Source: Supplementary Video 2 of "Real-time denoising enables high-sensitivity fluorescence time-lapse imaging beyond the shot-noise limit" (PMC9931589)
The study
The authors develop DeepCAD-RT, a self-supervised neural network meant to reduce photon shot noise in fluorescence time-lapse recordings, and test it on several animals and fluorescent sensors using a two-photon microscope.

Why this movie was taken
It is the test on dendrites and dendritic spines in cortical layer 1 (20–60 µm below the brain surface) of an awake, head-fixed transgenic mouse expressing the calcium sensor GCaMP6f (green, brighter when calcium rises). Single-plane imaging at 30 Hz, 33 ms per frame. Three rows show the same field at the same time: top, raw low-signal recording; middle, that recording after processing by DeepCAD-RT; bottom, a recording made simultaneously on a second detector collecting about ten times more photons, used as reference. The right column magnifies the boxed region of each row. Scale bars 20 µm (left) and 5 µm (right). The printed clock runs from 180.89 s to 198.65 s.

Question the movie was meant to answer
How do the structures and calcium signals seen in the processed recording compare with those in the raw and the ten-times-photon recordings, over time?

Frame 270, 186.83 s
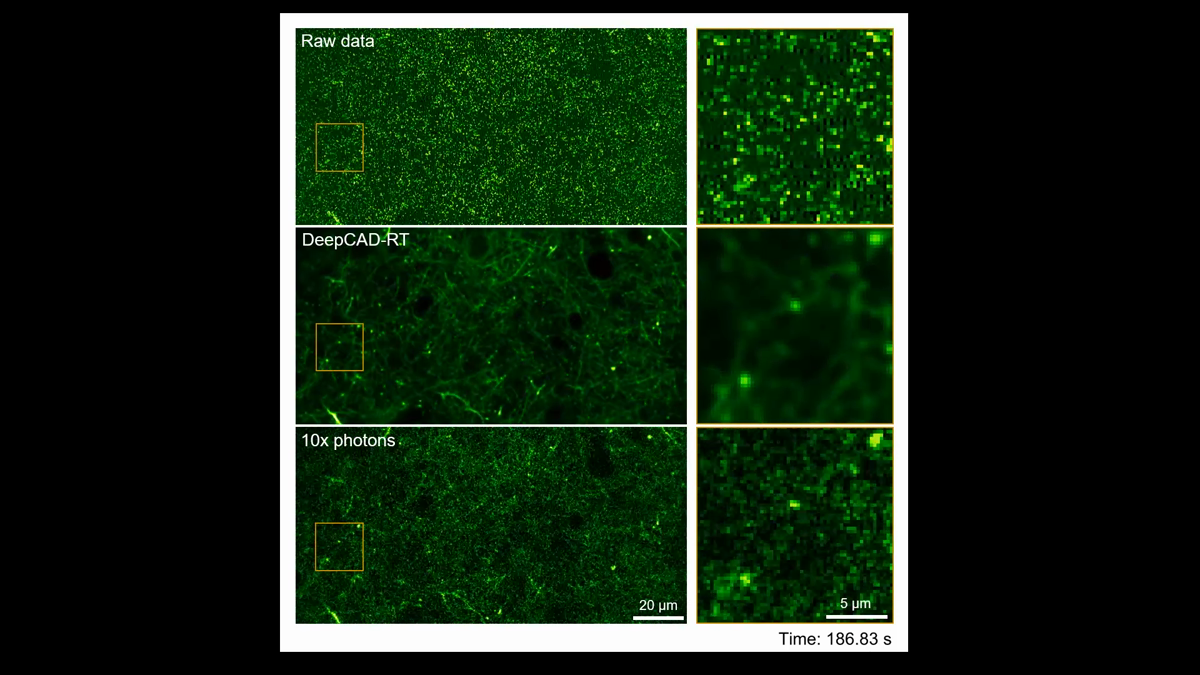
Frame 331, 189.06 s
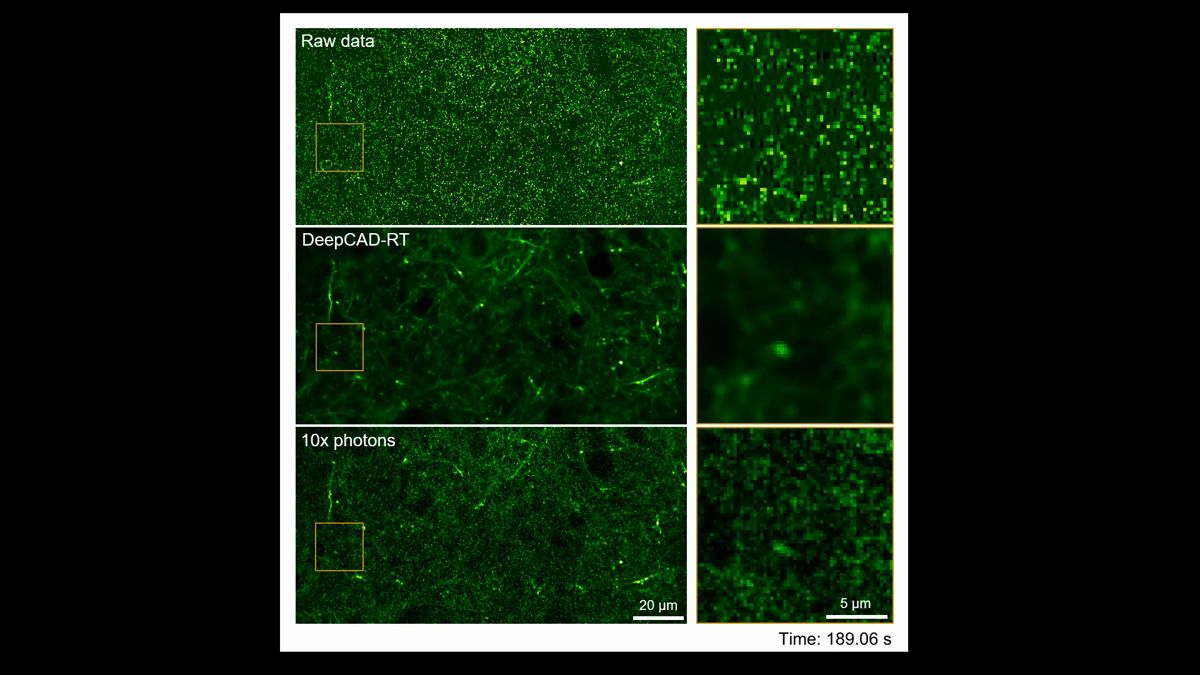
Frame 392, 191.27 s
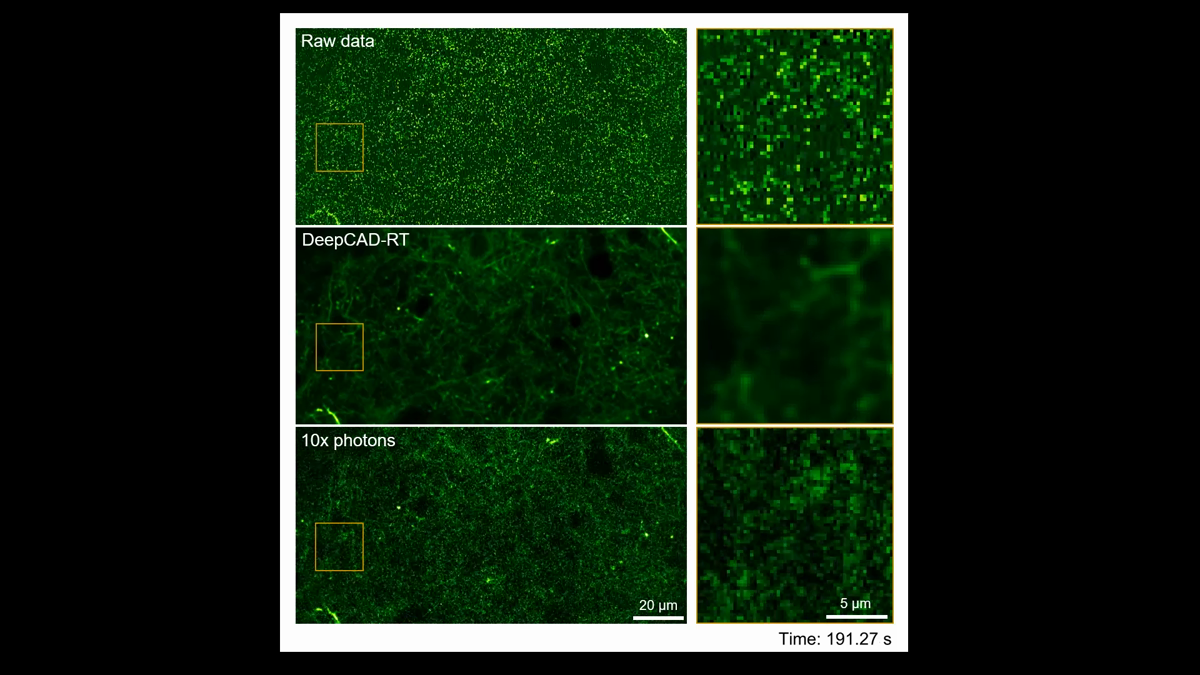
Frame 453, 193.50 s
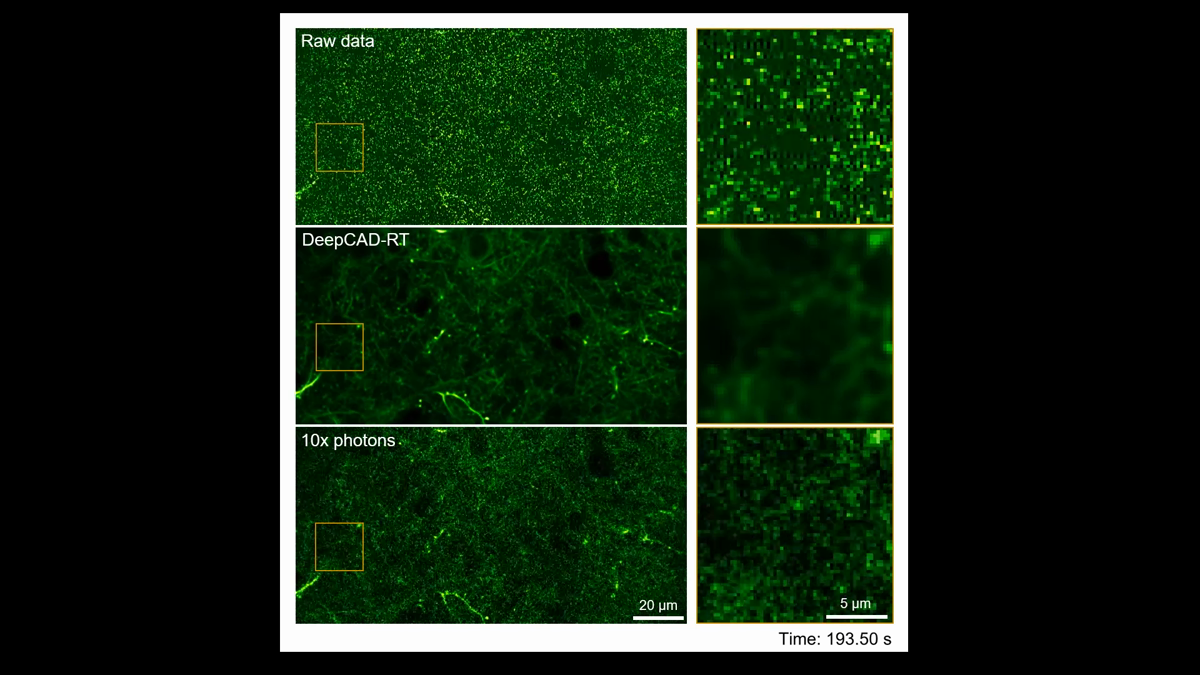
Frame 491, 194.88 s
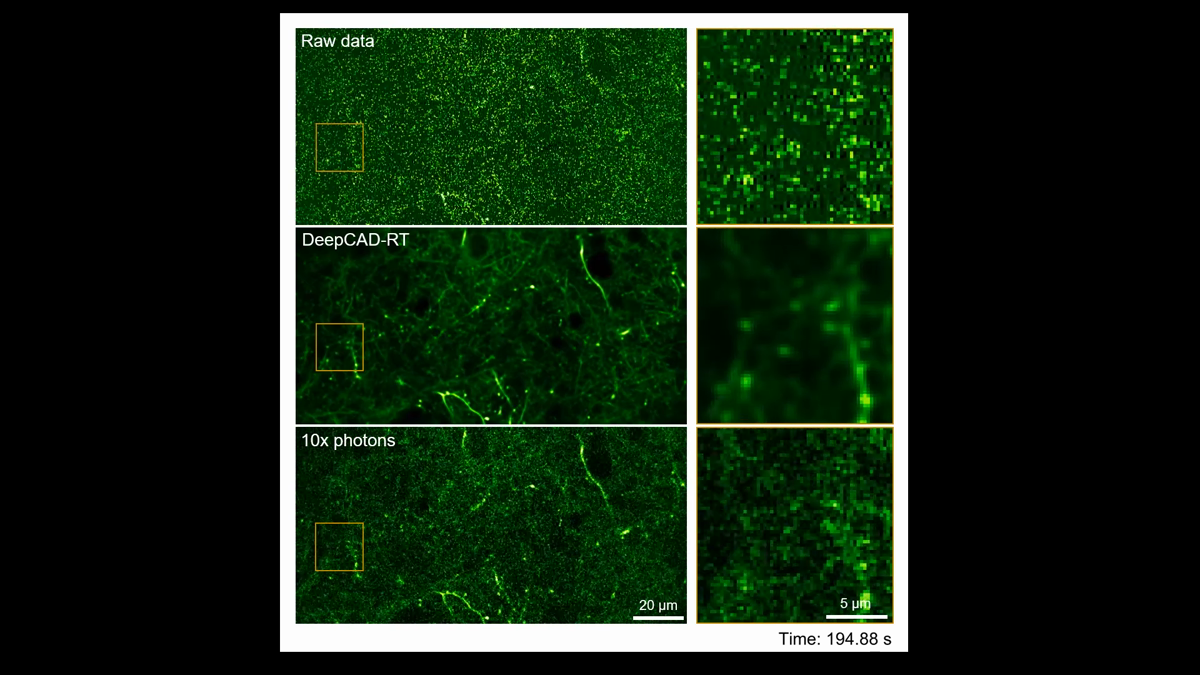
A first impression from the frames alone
A second neurite kinks or forks next to the large head, so the head's owner is in doubt. Seen: at 189.98 s an oblique process about 15 µm long lights with the first dendrite dark. At its lower end it forms a Y: one arm runs down out of the box and a short arm points to a faint blob at the large head's position. The kink lies on the first dendrite's path and matches the lower of the two puncta seen at 186.5 and 195.0 s. The reference shows the oblique process and patchy signal at the kink. Inference: another neurite crosses here. The punctum pair would then not belong to the silent dendrite, and the neckless large head could be a head on this other neurite. Its strong participation in all three first-dendrite events argues the other way.

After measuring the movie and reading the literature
A fibre passing a spine, seen once
In one event a second thin nerve process lights up beside a large spine head while the spine's dendrite is dark, and the ten-times-photon recording shows the signal running on past the head instead of ending there, so the head probably still belongs to the first dendrite, although one image plane cannot prove it.

What cannot be tested comes first: there is one image plane, with axial resolution 3.50 µm, one oblique event, and no other movie of spines. No z-stack exists in what was read, and the neck test is inconclusive.

Layer 1 is full of thin processes crossing at different depths. At 189.98 s one lights beside a large, apparently neckless head, forming a Y whose short arm points at the head. The reader asked whose head it is.

The event is real. The oblique process brightens in raw and reference rows while the first dendrite stays dark, far above any other window tested. The lower arm is equally clear; the left arm is weaker.

The ending at the head is not supported. In 1 of 1 oblique events the signal continues beyond the head to the box edge in both independent detectors, and the reference head shows no excess over the arm on either side. The head's own rise is no larger than in 9% of quiet windows, and the test would miss a share of about 5% of its full rise. DeepCAD-RT draws a rounder end, but the raw row also has a spot there, so a processing error is suggested, not shown.

The kink is not shown to be the earlier punctum: the reference punctum does not rise, yet the offset of the line equals the resolution. The Y is not clearly one neurite: in 4 of 5 strong lower-arm events the oblique is essentially silent, and in 2 another upper path lights. Their simultaneous rise at 190 s keeps a true fork possible.

The head joins 4 of 4 first-dendrite events, and in quiet periods follows the far shaft in both detectors, while its correlation with the oblique is 0.03 in the reference and 0.25 (p 0.054) in raw. Against this, the quiet head also follows the punctum (0.28, p 0.01 after removing the arm strips), and at frame 500 it rises with the punctum while the shaft barely does. Some small head signal may therefore come from another neurite or its blur. I put ownership by the first dendrite at 88%.

The paper does not discuss this; Fig. 2a uses another time and a box that leaves the head outside. Separating spine from shaft signal is an established analysis step (AUTOTUNE), and over-smoothing by adjacency-based denoisers is discussed (FAST). What is left is one illustrated crossing, useful as a caution for this field of view and no wider.

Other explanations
1. The head belongs to the oblique neurite. For: the left arm points at it; head area z 4.0; raw spot near it; raw quiet correlation 0.25, p 0.054. Against: no excess over the arm, signal beyond the head, reference correlation 0.03. A share under about 5% of its full rise is not excluded. About 4%.

2. The head belongs to, or shares signal with, the punctum's or lower arm's neurite. For: quiet correlation with the punctum survives removing the strips (0.28, p 0.01); bump at frame 500. Against: 4 of 4 first-dendrite events include the head; the lower arm's correlation disappears after removing the strips (0.05, p 0.30). Ownership about 5%; blurred-in signal quite possible.

3. The arm is an axon in contact with the head. For: it lies within the blur. Against: no local swelling in the reference. Not testable here. About 10%.

4. Oblique, left arm and lower arm are one forked neurite that often fails to fill the oblique. For: simultaneous rise at 358. Against: 4 of 5 strong lower-arm events lack the oblique, 2 take another path. About 35%; it does not decide ownership.

5. Denoiser invention. Rejected for oblique and lower arm (raw and reference agree). For the brightening at the head and punctum, processed minus reference is high against other windows (1.5% and 4.0% as high), but this is one event, the windows overlap, and raw points the same way. Suggestive, not shown.

6. Movement. Head position matches in events 15 s apart. The whole-field shift estimate gave exact zeros, probably locked to static graphics, so movement at 190 s was not tested.

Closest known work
PMC11021036 (AUTOTUNE, opened in passages), nearest in method: assigns spines to a long dendrite and subtracts the scaled shaft signal. Same: separating a spine's signal from its surroundings in awake mice. Different: passages read do not treat a second crossing neurite.

PMC9931589 (source, opened in passages): same recording; no ownership or crossing question in what was read.

PMC12552699 (FAST, opened in passages): says adjacency-based denoisers need high-resolution imaging to prevent over-smoothing and artifacts. Same general concern; no spine example in what was read.

PMC6664352 (opened in one passage): neuropil contamination of calcium signals, general.

PMC8415616 (search result only): 3D light-electron microscopy of layer 2/3 spines, the type of method that could settle contact.

Left as new: one illustrated crossing at one head in one event. No general claim.

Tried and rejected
- First oblique ROI gave events at 186 and 495; images show the second dendrite crossing it, so it was split.
- Earlier wording that the head stays quiet apart from first-dendrite events was wrong: bumps at frames 500 and 509 (+39, +41; shaft +6.5, +11.7) exceed the 358 rise of +21.
- z values by frame noise overstate the head rise; window nulls are now used beside them.
- Reading the punctum offset as separation: withdrawn as proof, equal to the resolution.
- Neck ring test inconclusive. Whole-field shift estimate unusable.
- DeepCAD-RT z values in a check are inflated by temporal smoothness and are not used. Its quiet correlations of head with oblique (0.40) and punctum (0.58) fall to 0.15 (p 0.29) and 0.17 (p 0.12) after removing the strips.
- Scripts that failed: checks.

